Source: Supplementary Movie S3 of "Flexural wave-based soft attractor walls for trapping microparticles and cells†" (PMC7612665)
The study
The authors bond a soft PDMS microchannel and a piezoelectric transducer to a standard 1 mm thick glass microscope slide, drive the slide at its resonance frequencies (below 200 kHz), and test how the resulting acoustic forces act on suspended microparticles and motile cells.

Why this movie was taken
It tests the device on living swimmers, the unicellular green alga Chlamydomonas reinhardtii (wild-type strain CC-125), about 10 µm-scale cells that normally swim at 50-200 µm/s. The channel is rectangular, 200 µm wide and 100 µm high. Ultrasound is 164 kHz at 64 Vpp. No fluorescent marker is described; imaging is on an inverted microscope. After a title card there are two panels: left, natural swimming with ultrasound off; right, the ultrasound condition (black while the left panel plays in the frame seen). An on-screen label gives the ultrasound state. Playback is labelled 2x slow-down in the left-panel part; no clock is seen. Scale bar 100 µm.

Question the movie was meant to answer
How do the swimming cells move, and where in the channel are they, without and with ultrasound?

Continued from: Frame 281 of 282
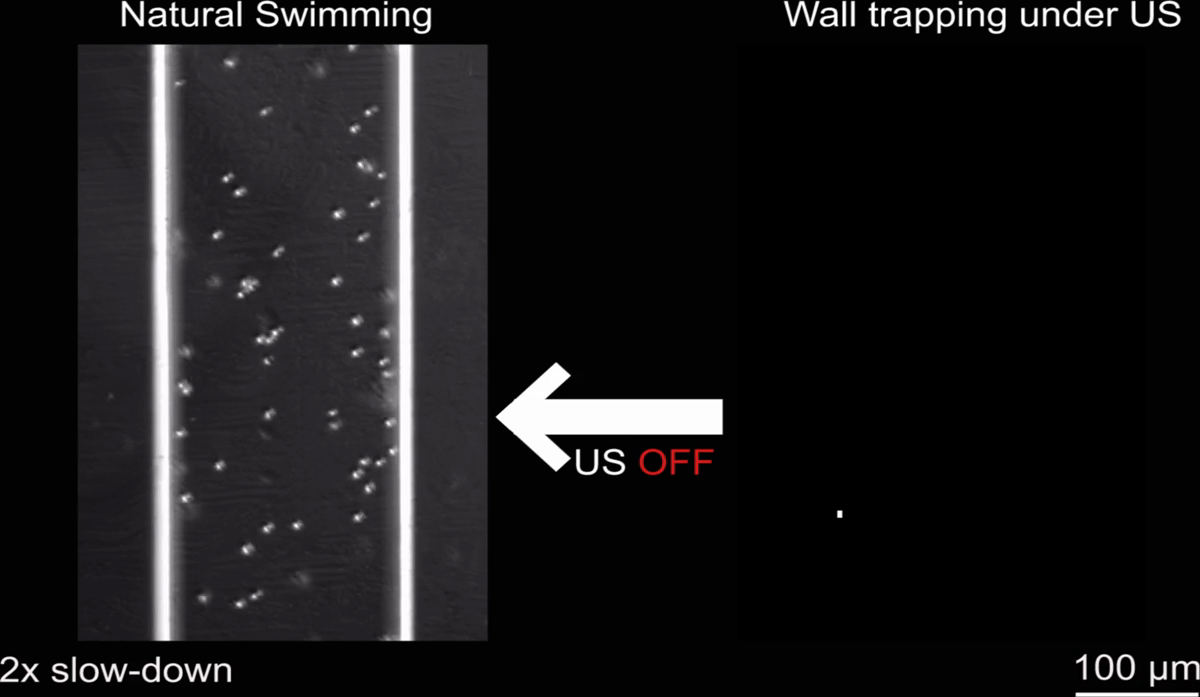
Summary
Chlamydomonas cells pull themselves along with two beating flagella, and wall contact redirects them. Without a clock, times are frame numbers. With ultrasound off (frames 91-107), 40-50 cells swim in independent directions, about 4 µm per new image, and about 45% lie near side walls but exchange with the interior. In the next step (107-109) cells near both walls jump outward together, several by 10-20 µm, so the sound had probably begun although the panel is still labelled natural swimming. The recording pauses (111), and the ultrasound panel resumes from the same positions (141). By 153 the wall rows have blurred together while several mid-channel cells stay sharp, so captured cells have changed height. The film then skips ahead (176): out-of-focus cells line both walls and few sharp cells remain between them.

With ultrasound off again (195-281), about 50 cells swim individually at their earlier pace, and about 25-35% lie near walls. Fixed marks and one immobile cell show that this is the same field.

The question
Largely answered. Without ultrasound, cells cross the channel, follow walls briefly and leave, with no shared direction. With ultrasound, near-wall cells are pressed to the nearest wall within one or two images, shift in height and mostly stay, while swimmers from mid-channel reach the walls singly. Capture is incomplete here, since several cells remain in the interior and blurred ones reappear inward. Companion movies fill gaps: the same field at 64 Vpp shows nearly continuous blurred rows and an almost empty middle (Movie S4), and pulsed ultrasound repeatedly traps and frees individual cells in one shot (Movie S5). In this movie the cut hides the release, many cells began near walls and blurred cells are hard to count. It does not separate radiation force from streaming.

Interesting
1. Near-wall cells move outward faster than any had swum, then change depth together (107-153). Passive 10 µm particles also collect at both walls of a 200 µm rectangular channel on this device (Movie S1), so flagella are not needed for wall collection. In Movie S4 wall cells look mostly sharp at 40 Vpp and blurred at 64 Vpp, so the depth shift may need stronger drive. Fairly sure of the shift; unsure of its direction. Test: image in three dimensions with live cells, deflagellated cells, and tracer beads small enough to reveal streaming.

2. Some mid-channel cells hold still under ultrasound. One keeps its site throughout (91-281), but two others stay through the last ultrasound image (177) and are gone by 195. Flagellar adhesion, 1-4 nN in other work (PMC7759384), may outcompete the acoustic force and later let go. Sure that they stay; unsure why, and the permanent one could be dead. Test: resolve flagella, compare adhesion-deficient mutants, and compare red with blue light, because adhesion depends on light colour in other work.

3. Swimmers advance about 4 µm per image before and after ultrasound, and neighbours part at a wall (267-281), so brief trapping probably spares flagellar function. Fairly sure of motility; no individual is followed from capture to release. Test: film uncut at high speed, measuring beat frequency, swimming speed and calcium before, during and after sonication.

